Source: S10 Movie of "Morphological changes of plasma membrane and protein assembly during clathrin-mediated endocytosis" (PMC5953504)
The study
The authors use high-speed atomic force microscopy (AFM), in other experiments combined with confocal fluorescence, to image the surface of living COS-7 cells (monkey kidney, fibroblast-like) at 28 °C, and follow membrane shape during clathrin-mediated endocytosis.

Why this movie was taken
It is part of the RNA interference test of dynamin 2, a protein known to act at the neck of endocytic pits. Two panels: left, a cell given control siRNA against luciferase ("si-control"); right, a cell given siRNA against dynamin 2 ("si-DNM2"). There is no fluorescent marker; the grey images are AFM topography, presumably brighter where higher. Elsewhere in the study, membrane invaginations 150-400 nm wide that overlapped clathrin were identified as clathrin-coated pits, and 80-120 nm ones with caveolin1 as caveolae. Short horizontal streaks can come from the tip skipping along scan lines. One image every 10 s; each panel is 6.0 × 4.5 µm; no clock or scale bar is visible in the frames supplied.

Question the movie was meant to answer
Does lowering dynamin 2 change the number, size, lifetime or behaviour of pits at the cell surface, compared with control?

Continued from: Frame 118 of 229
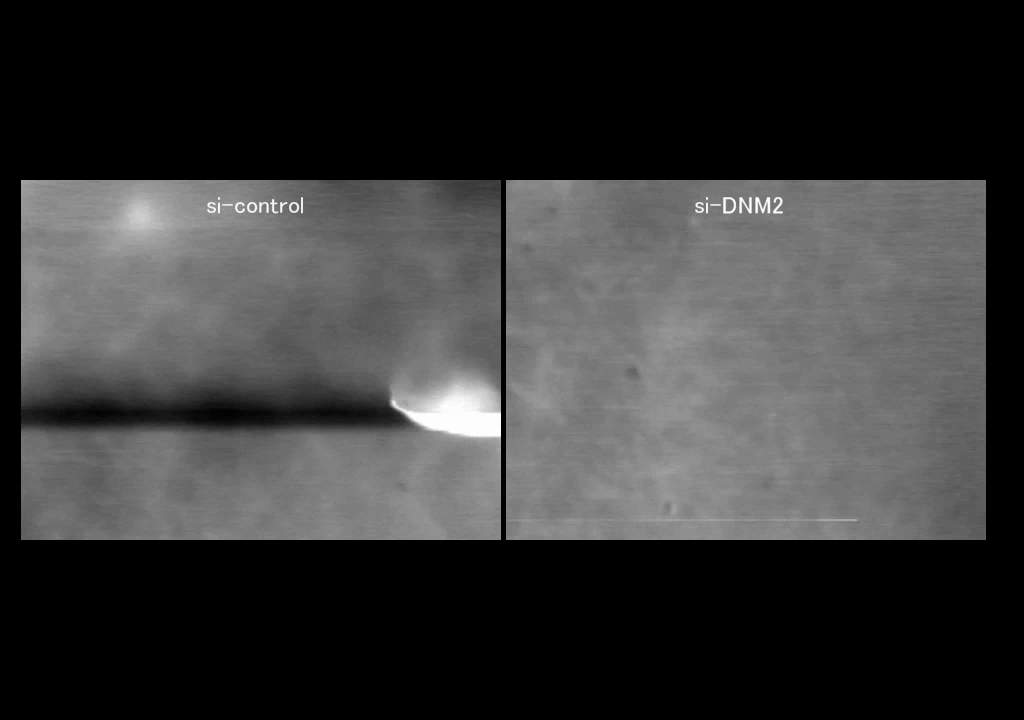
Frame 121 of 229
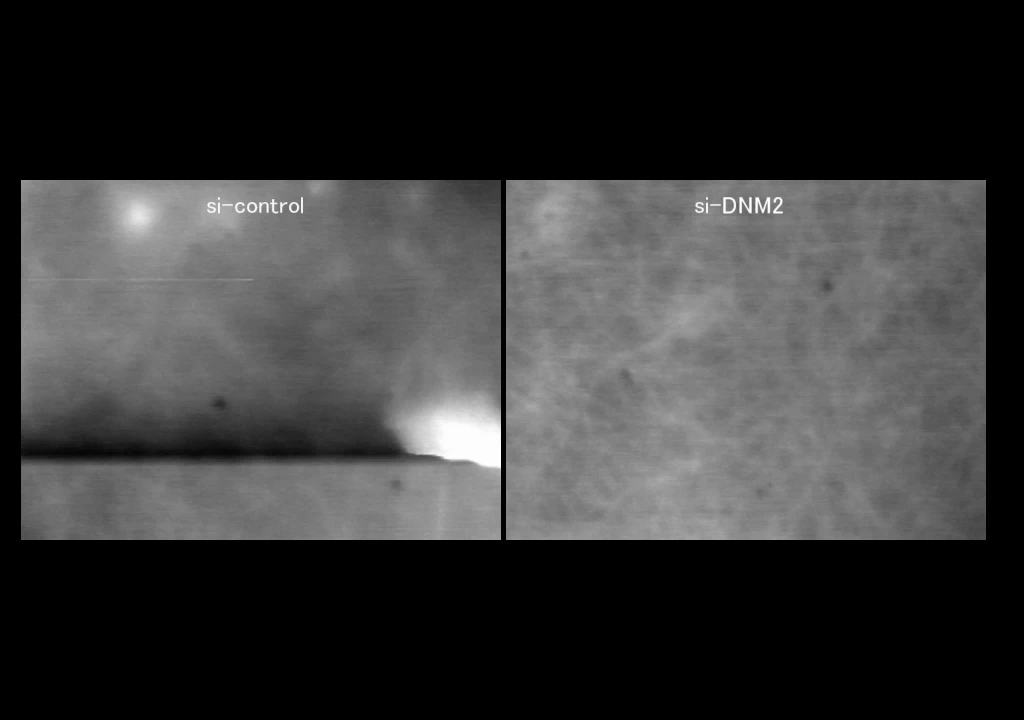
The dynamin 2-depleted cell closes its lowest pit with a cap. The raised edge noted last time becomes a small mound over the site within 10 s, and this flattens over the next 20 s. That supports reading a raised rim as the start of a cap, perhaps pushed by actin, and shows again that capping survives depletion, though not that a vesicle was released. The pit beside the earlier cap stays open but becomes shallower, while a new one, about 150 nm wide, opens in the upper right and deepens over 20 s. The mesh reappears with a low, diagonal ridge, perhaps a cortical actin bundle, although firmer tip contact could also sharpen the mesh.

In the control, the small lower pit deepens and remains open. Another pit, about 150 nm wide, becomes visible above the dark scan-line band as that shifts with the protrusion, so it may have been uncovered rather than newly formed. The protrusion's swollen flank spreads and its sharp crest disappears, consistent with a ruffle folding over, though the tip could be pushing it.

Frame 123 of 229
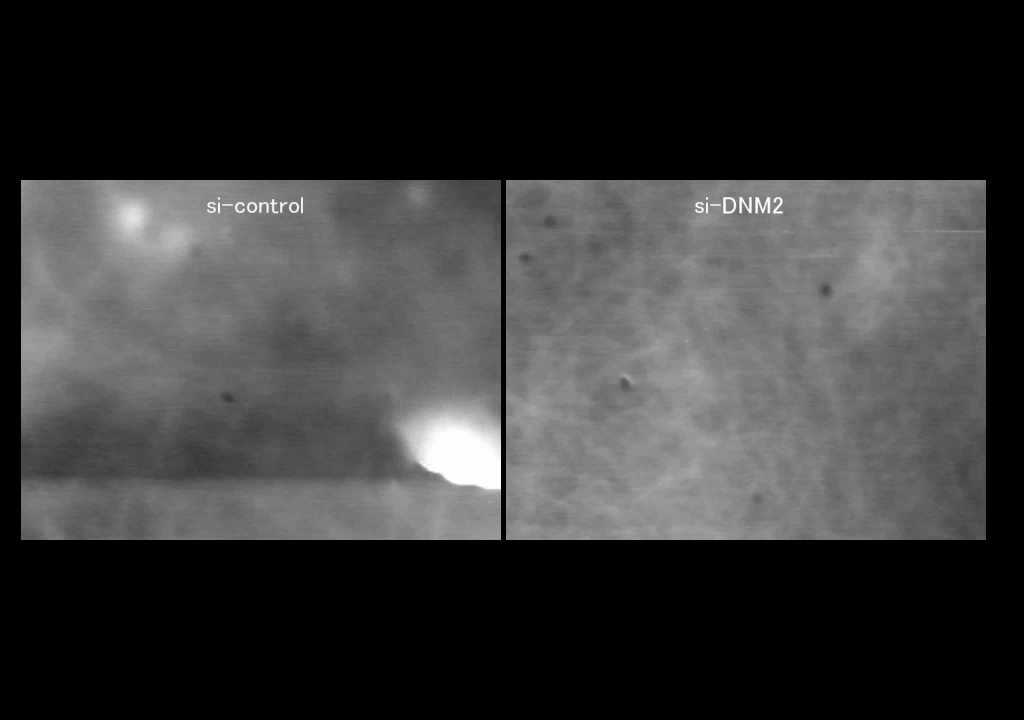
The dynamin 2-depleted cell is accumulating open pits again, now about five, while the control loses one. At the depleted cell's upper left, two faint dips that have been traceable for about a minute both darken into clear pits, one as a swelling at its site subsides, and the upper-right pit darkens further, so invagination still proceeds. The pit beside the earlier cap, which had been growing shallower, darkens again and gains a bright raised edge in the last 10 s. Its shallowing was therefore not closure, and the rim may be an early, perhaps actin-driven, cap. A broad swelling rises beside the upper-right pit, too wide to be a cap.

In the control, the small lower pit fades and gives way within 20 s to a faint swelling, after roughly 40-50 s open. The pit higher up persists but looks smaller. The large protrusion draws back at its left end, and the dark band fades with it, supporting a scan artefact. Over 20 s, the higher count cannot distinguish slow scission from a burst of initiation.

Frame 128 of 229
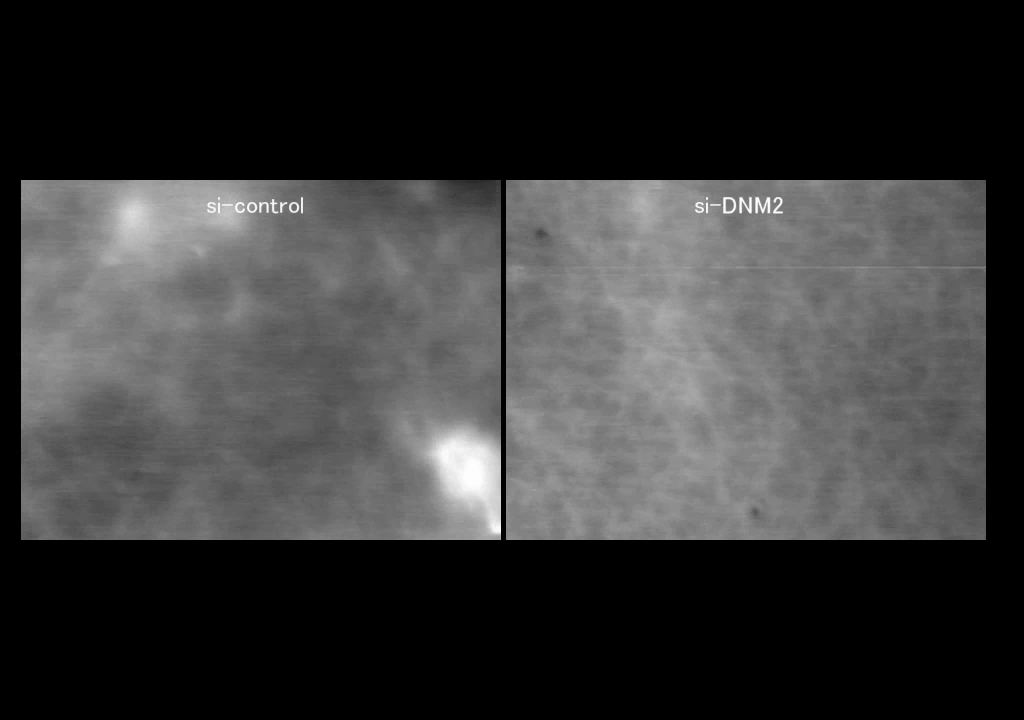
The dynamin 2-depleted cell disperses its cluster of pits, so the recent rise to five was brief. The rimmed pit, open for about 80 s, becomes a small mound within 10 s, and this flattens in the next 10 s, again supporting a raised rim as an early cap. One upper-left pit disappears about 50 s after it darkened, and the deep upper-right pit after about 90 s, the latter within 10 s and with no cap seen. The other upper-left pit and the lower one, already open for about 2 min, stay open. Pits therefore still close in the depleted cell, perhaps using residual protein, though flattening would look similar.

The control cell empties too. Its central pit is gone within 10 s, with a faint fleck over the site soon after. Beside the upper bump, a shallow depression deepens by about 30 s, fades and gives way to a fleck by 50 s, consistent with a short-lived capped pit. The protrusion shrinks from about 1.3 to 0.9 µm and loses its sharp edge, as a retracting ruffle would. Closure by itself still fails to separate the cells.

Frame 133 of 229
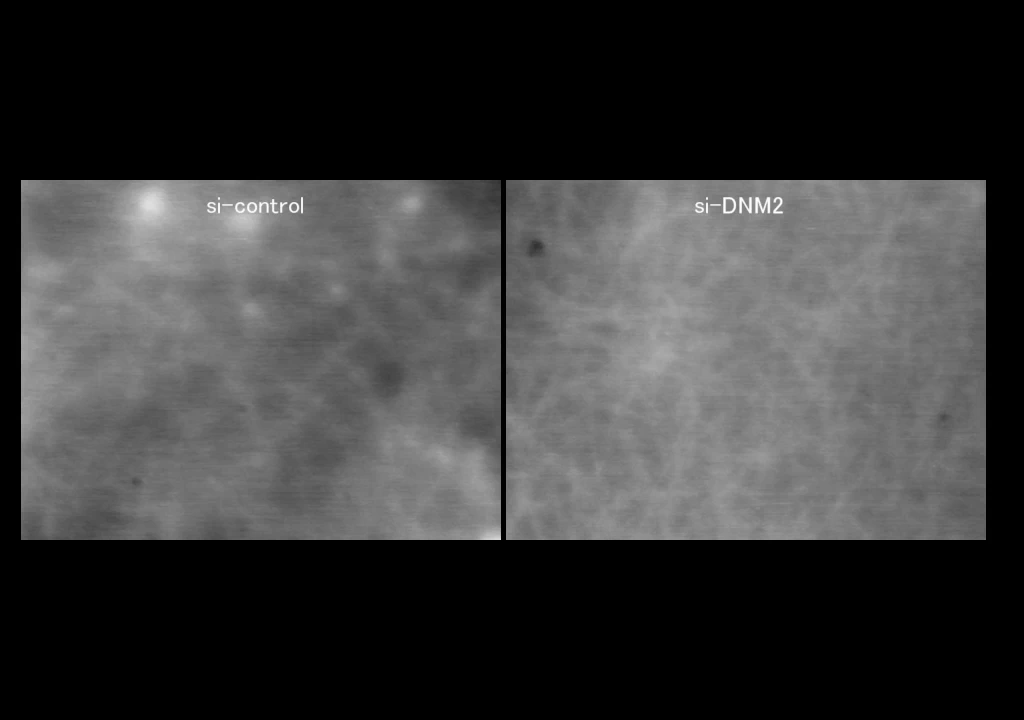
The dynamin 2-depleted cell keeps one pit growing while it replaces another. Its upper-left pit deepens and widens to nearly 200 nm, and has been dark for roughly 110 s, consistent with continued coat assembly or with a neck slow to be cut, though the longest control pit has lasted as long. The lower pit darkens, then disappears within 10 s with no cap seen, about 140 s after it first appeared, so it too was held before an abrupt loss. A small depression near the right edge appears faintly after about 20 s and sharpens by 50 s. The mesh is also clearer.

The control cell finishes withdrawing its protrusion, which sinks steadily to a low remnant over 50 s, as expected if its actin core disassembles. The fleck over its upper pit flattens within 20-30 s. A lower-left pit opens, deepens by about 30 s and is already shrinking by 50 s. A new soft-edged dip, about 0.4 µm wide, may be local cortical sagging rather than a coated pit.

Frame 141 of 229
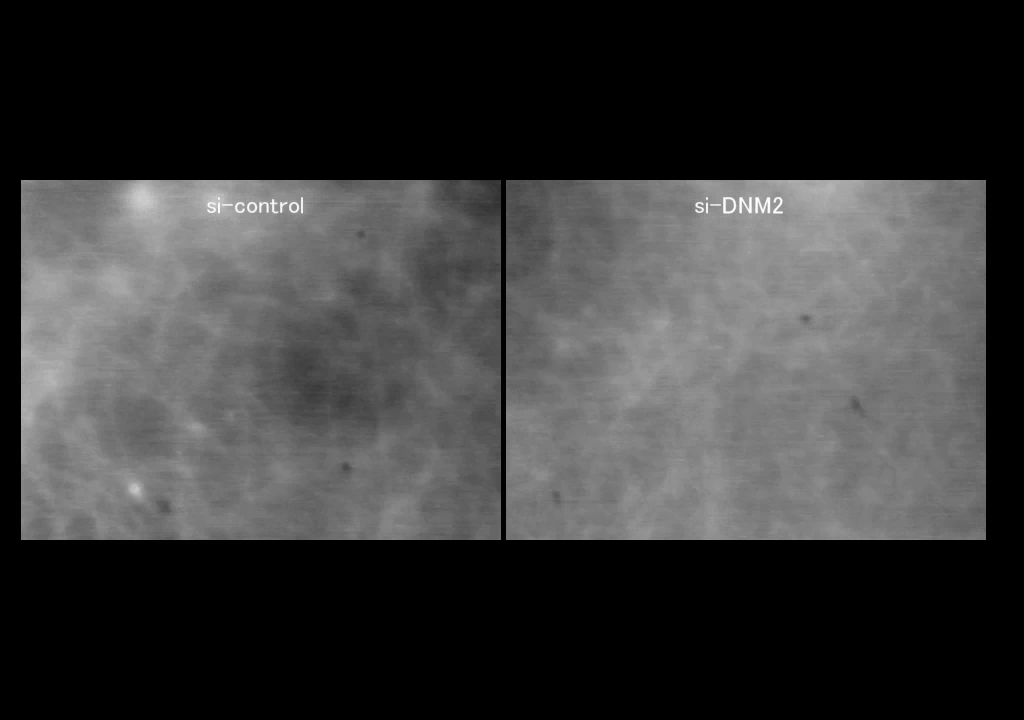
The dynamin 2-depleted cell finally loses its longest-tracked pit. The upper-left one stays dark and round, near 200 nm, for another 50 s and then disappears within 10 s with no cap seen, about 170 s after it darkened and perhaps 230 s after its first faint dip. A long hold followed by abrupt loss fits a mature coat waiting for too little dynamin, but one pit is weak evidence, and sudden flattening would look similar. Initiation continues: the right-edge pit is lost within 30 s, while two narrower pits open nearby and persist at least 50 s, followed by a faint one at lower left.

The control turns over faster. Its lower-left pit is gone within 10 s. A central pit opens, deepens by 30 s, shrinks by 50 s and is gone by 60 s; three more then open. Flecks rise beside two newly visible pits, so raised membrane is not specific to closure, perhaps reflecting local actin assembly at other stages too. A sag over 1 µm wide forms again, probably cortical relaxation.

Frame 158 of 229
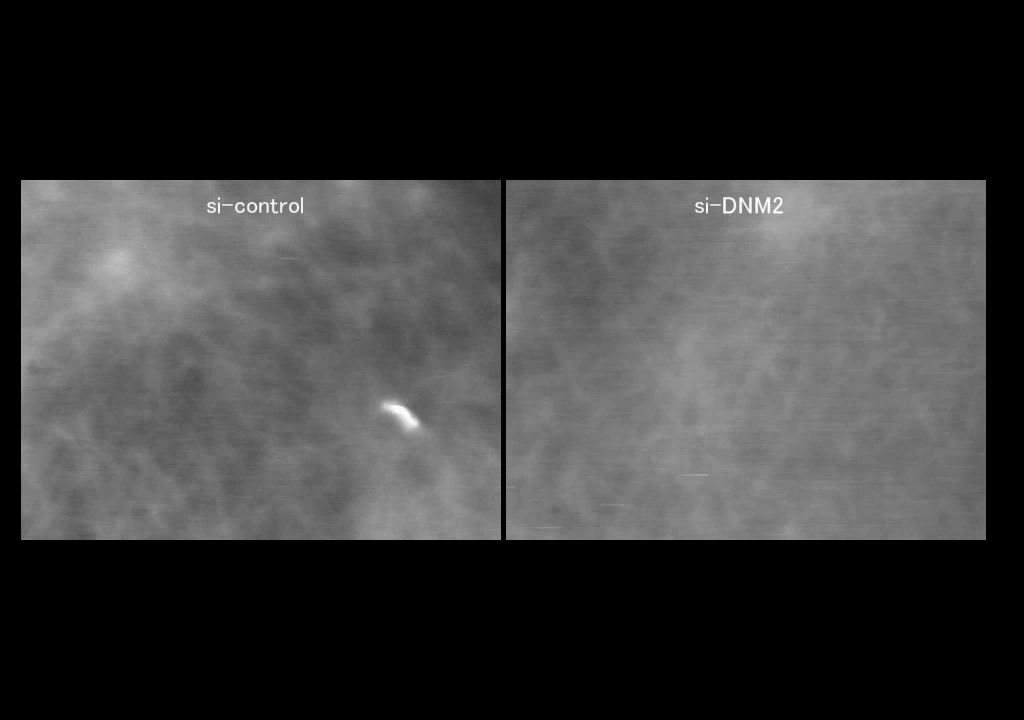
The dynamin 2-depleted cell again holds pits open longer than the control. Its lower-left pit deepens and stays open for about 140 s, until drift carries it out of view, so its loss is not closure. Near the right side, a second pit opens right beside one of the narrow pits noted earlier. The older one is gone by about 110 s, some 170 s after it opened, and the newer one by about 130 s, after roughly 120 s, neither with a clear cap. This fits delayed scission, but a stalled coat or stable caveolae would look similar.

The control loses all its earlier pits within 30 s, the lower-left ones as a neighbouring fleck spreads over them and two others under small flecks. A new central pit lasts about 40 s and is capped, and one at the right margin gives way to a bump within 20 s. A separate fleck then grows over 60 s into a curved ridge about 0.6 µm long, probably an actin-driven ruffle.

Neither cell ends with a clear pit in view, so initiation also pauses in the control.

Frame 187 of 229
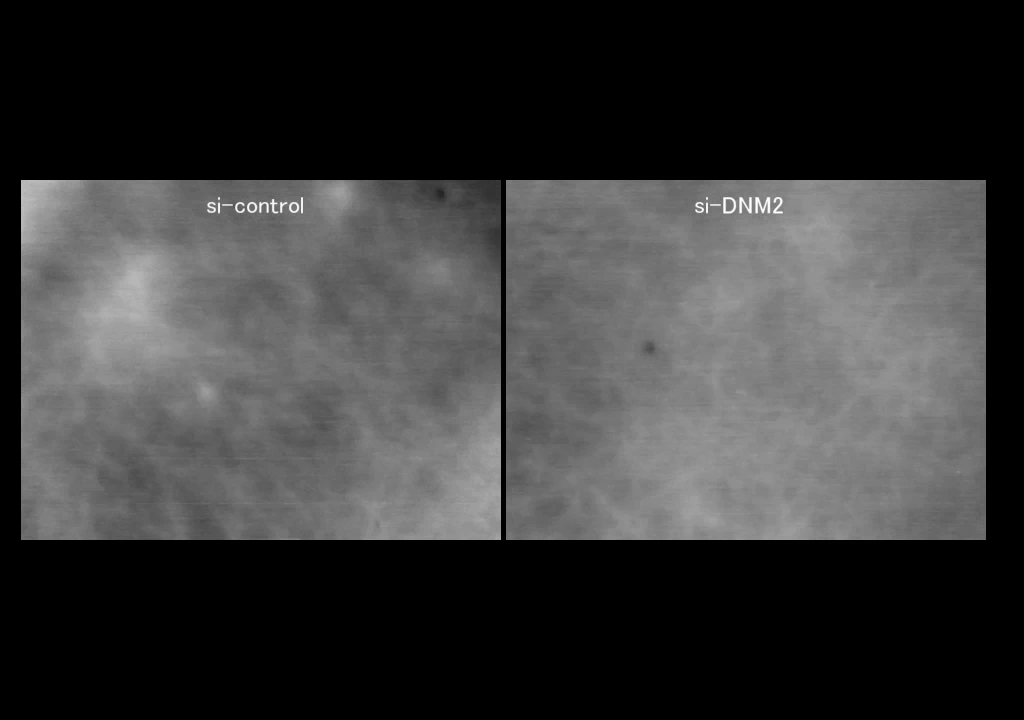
The control cell grows its ridge into a ruffle and takes it down again within about 3 min. Over 100 s it spreads into a sheet about 1 µm long with a sharp advancing edge, then softens, sinks and is a low remnant by about 190 s, as expected if branched actin pushes the edge out and then disassembles. Its pits are brief and usually capped. One beside the upper bump gives way to a mound within about 40 s, one near the ruffle is lost after about 50 s, a small one becomes a fleck, and a central one lasts about 40 s. A tiny pit at the right gains a raised edge and turns into a notched mound that is gone within another 50 s. A new pit is open at the far upper edge.

The dynamin 2-depleted cell initiates slowly and holds what it makes. One central-right pit deepens gradually, stays open for about 150 s and then disappears within 10 s with no cap. A tiny one to its right lasts about 80 s and is followed by a small swelling, and a lower-left one drifts out of view still open after at least 80 s. A fresh pit about 150 nm wide is now open. Slow scission would explain the long hold, but so few pits leave the comparison open.

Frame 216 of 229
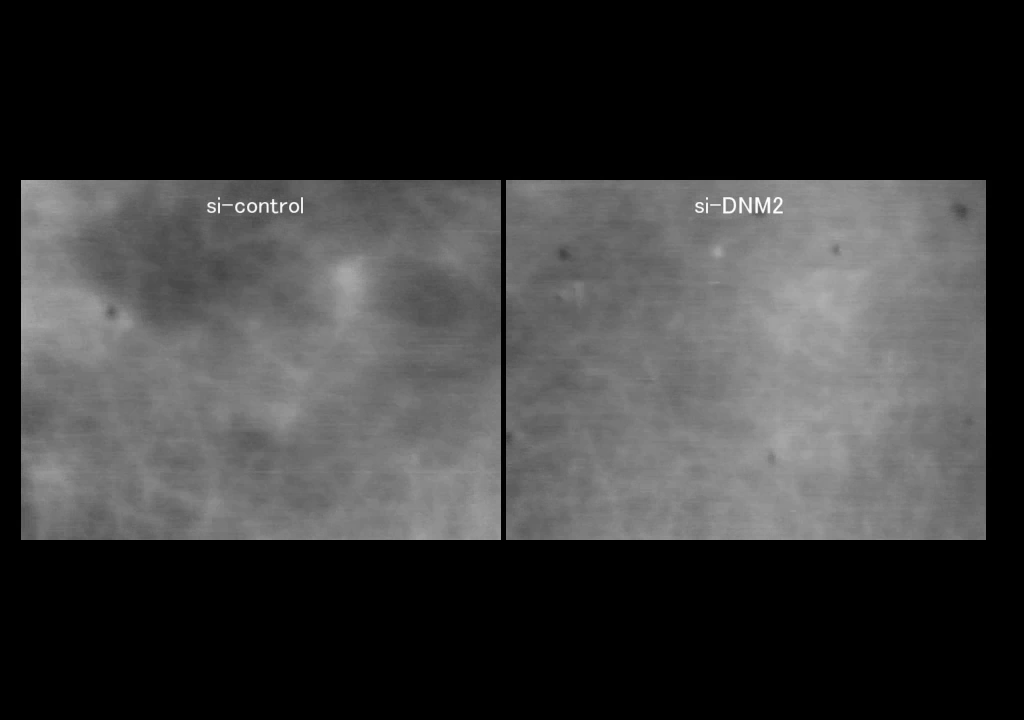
The dynamin 2-depleted cell again builds up open pits, while the control opens and clears them quickly. In the depleted cell the first pit is lost within 40 s. Three more open around it: an upper-left and a right-hand one each last about 80 s and are capped by flecks, and an upper one lasts about 120 s and goes without a cap. After about 150 s only a lower central pit and one at the right edge are clear, lasting about 90 and 100 s. Several then open, leaving at least five. One of an upper-left pair stays open for 120 s, and the deepest, near 200 nm wide, for at least 80 s. Its partner and an upper central pit give way to small mounds, so capped closure continues. The crowding fits slow scission plus a burst of initiation; small caveolae may contribute.

The control opens about a dozen pits at scattered sites, nearly all gone within 20-70 s. A left one disappears as the adjoining membrane swells, and another now sits beside a fleck. A larger protrusion rises and narrows, and the membrane sags broadly, probably as cortical actin remodels. Initiation is therefore at least as frequent in the control; it is the time spent open that differs here.

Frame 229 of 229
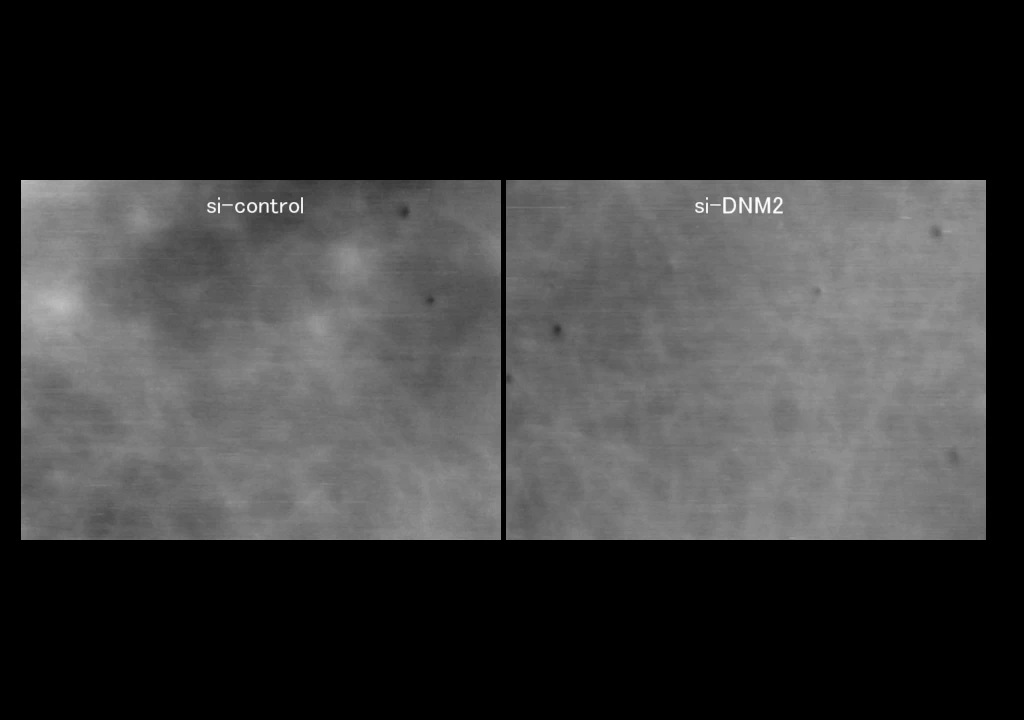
The dynamin 2-depleted cell ends the movie with both slow and completed turnover. The upper member of the upper-left pair fades and is lost after about 80 s more, about 200 s after it opened. Beside its partner's cap a small dip deepens into a clear pit and is still open at the end, at least 120 s and perhaps 210 s old, and the right-hand pit persists throughout. A large dark pit at the upper centre stays open for about 100 s in all, then fades. The lower pit, however, gains a raised edge, becomes a mound and flattens within about 40 s. The deep upper-right pit is lost after about 130 s, with a new one opening about 150 nm away.

The control clears its left pit within 20 s. A later one there lasts about 40 s and is capped, while two others remain open at the end. Its protrusion softens and sinks, probably as actin disassembles.

Overall, pits in the depleted cell usually stay open two to three times as long as in this control, as delayed scission would predict, while capped closures show that the process is not blocked. Some narrow pits may be caveolae, and one cell per condition cannot assign the difference to dynamin 2.

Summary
The cell surface is a plasma membrane over cortical actin, where coats bend patches into pits. Dynamin 2 normally helps cut the neck, and closure from outside appears as loss of the hole. Over 38 min, both cells repeatedly opened and closed pits, about 50-60 clear ones each. The control cleared most within 20-70 s (longest about 2 min), including a near-synchronous loss of four at about 6.5 min. Its protrusions, probably actin ruffles, grew and sank, the largest withdrawing by 22 min.

The dynamin 2-depleted cell alternated between holding and clearing pits. All four early pits closed by about 3 min; a row stayed open from about 10.3 to 12.8 min, then was lost within 20 s; later pits often lasted 120-200 s, and one perhaps 230 s (about 19-23 min). It ended with about five pits open, against two in the control. Many closures in both cells were followed by small mounds that flattened within tens of seconds, consistent with brief actin-driven caps. Scission itself was never visible.

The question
Between these two cells, yes; as an effect of dynamin 2, not established. Lifetime differs most: pits followed from opening to loss stayed open for a median of about 40 s in the control (51 pits) and 90-110 s in the depleted cell (40 pits). Initiation was similar, so the depleted cell had about twice as many pits open at once (mean about 2.3 against 1.0), despite lulls such as frame 158. Its pits were slightly narrower (median width about 120 against 140 nm), so size gives no sign of enlarged, stalled coats. Behaviour also differs: a raised fleck followed about two-thirds of control closures but only about a third of depleted ones, which more often vanished within 10 s. In other COS-7 cells about 70% of pits close under a one-sided bulge and about 10% without one (PMC10393992). All this fits slower scission, perhaps with weaker actin coupling, and not a block.

The control may, however, be the unusual cell. Two untreated COS-7 cells filmed before drug addition in the same study held pits for medians of about 60-110 s and up to about 220-240 s, much like the depleted cell. Published COS-7 lifetimes are 85 ± 25 s with tagged normal dynamin 2 (PMC6593877) and 40 to about 300 s (PMC10393992). Cell-to-cell variation, one cell per condition, unknown knockdown level and ruffles hiding pits in the control therefore prevent a firm answer. Caveolae may contribute, but they made up only about 9% of pits in COS-7 cells in other work (PMC6593877).

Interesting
1. A raised rim can precede a cap. In the depleted cell, rimmed pits became mounds within about 10 s (frames 118-121, 123-128, 222-225). I am moderately sure of the sequence; the cause is probably actin, since Arp2/3 inhibition or N-WASP loss suppresses such bulges in COS-7 cells (PMC10393992), but flecks also rose beside open pits. Caps seem rarer after depletion, with low confidence because the control's relief is rougher. Test: AFM with fluorescent actin and clathrin in several depleted cells, with dynamin 2 re-expressed.

2. Pits come and go in groups. Four control pits closed within the same 10 s before frame 40, and the depleted cell had lulls and bursts. Shared tension or cortical actin activity could coordinate them; chance is a real alternative. Confidence is low. Test: compare event timing with randomised data across many cells, then shift tension osmotically.

3. New pits open close to old ones, such as within about 100 nm of a lost pit near frame 104, beside a fading cap in frame 118 and about 150 nm from a lost pit by frame 229. These may be reused endocytic sites, or the same mouth reopening. Confidence is low because of drift. Test: drift-corrected site statistics with clathrin and caveolin1 markers.

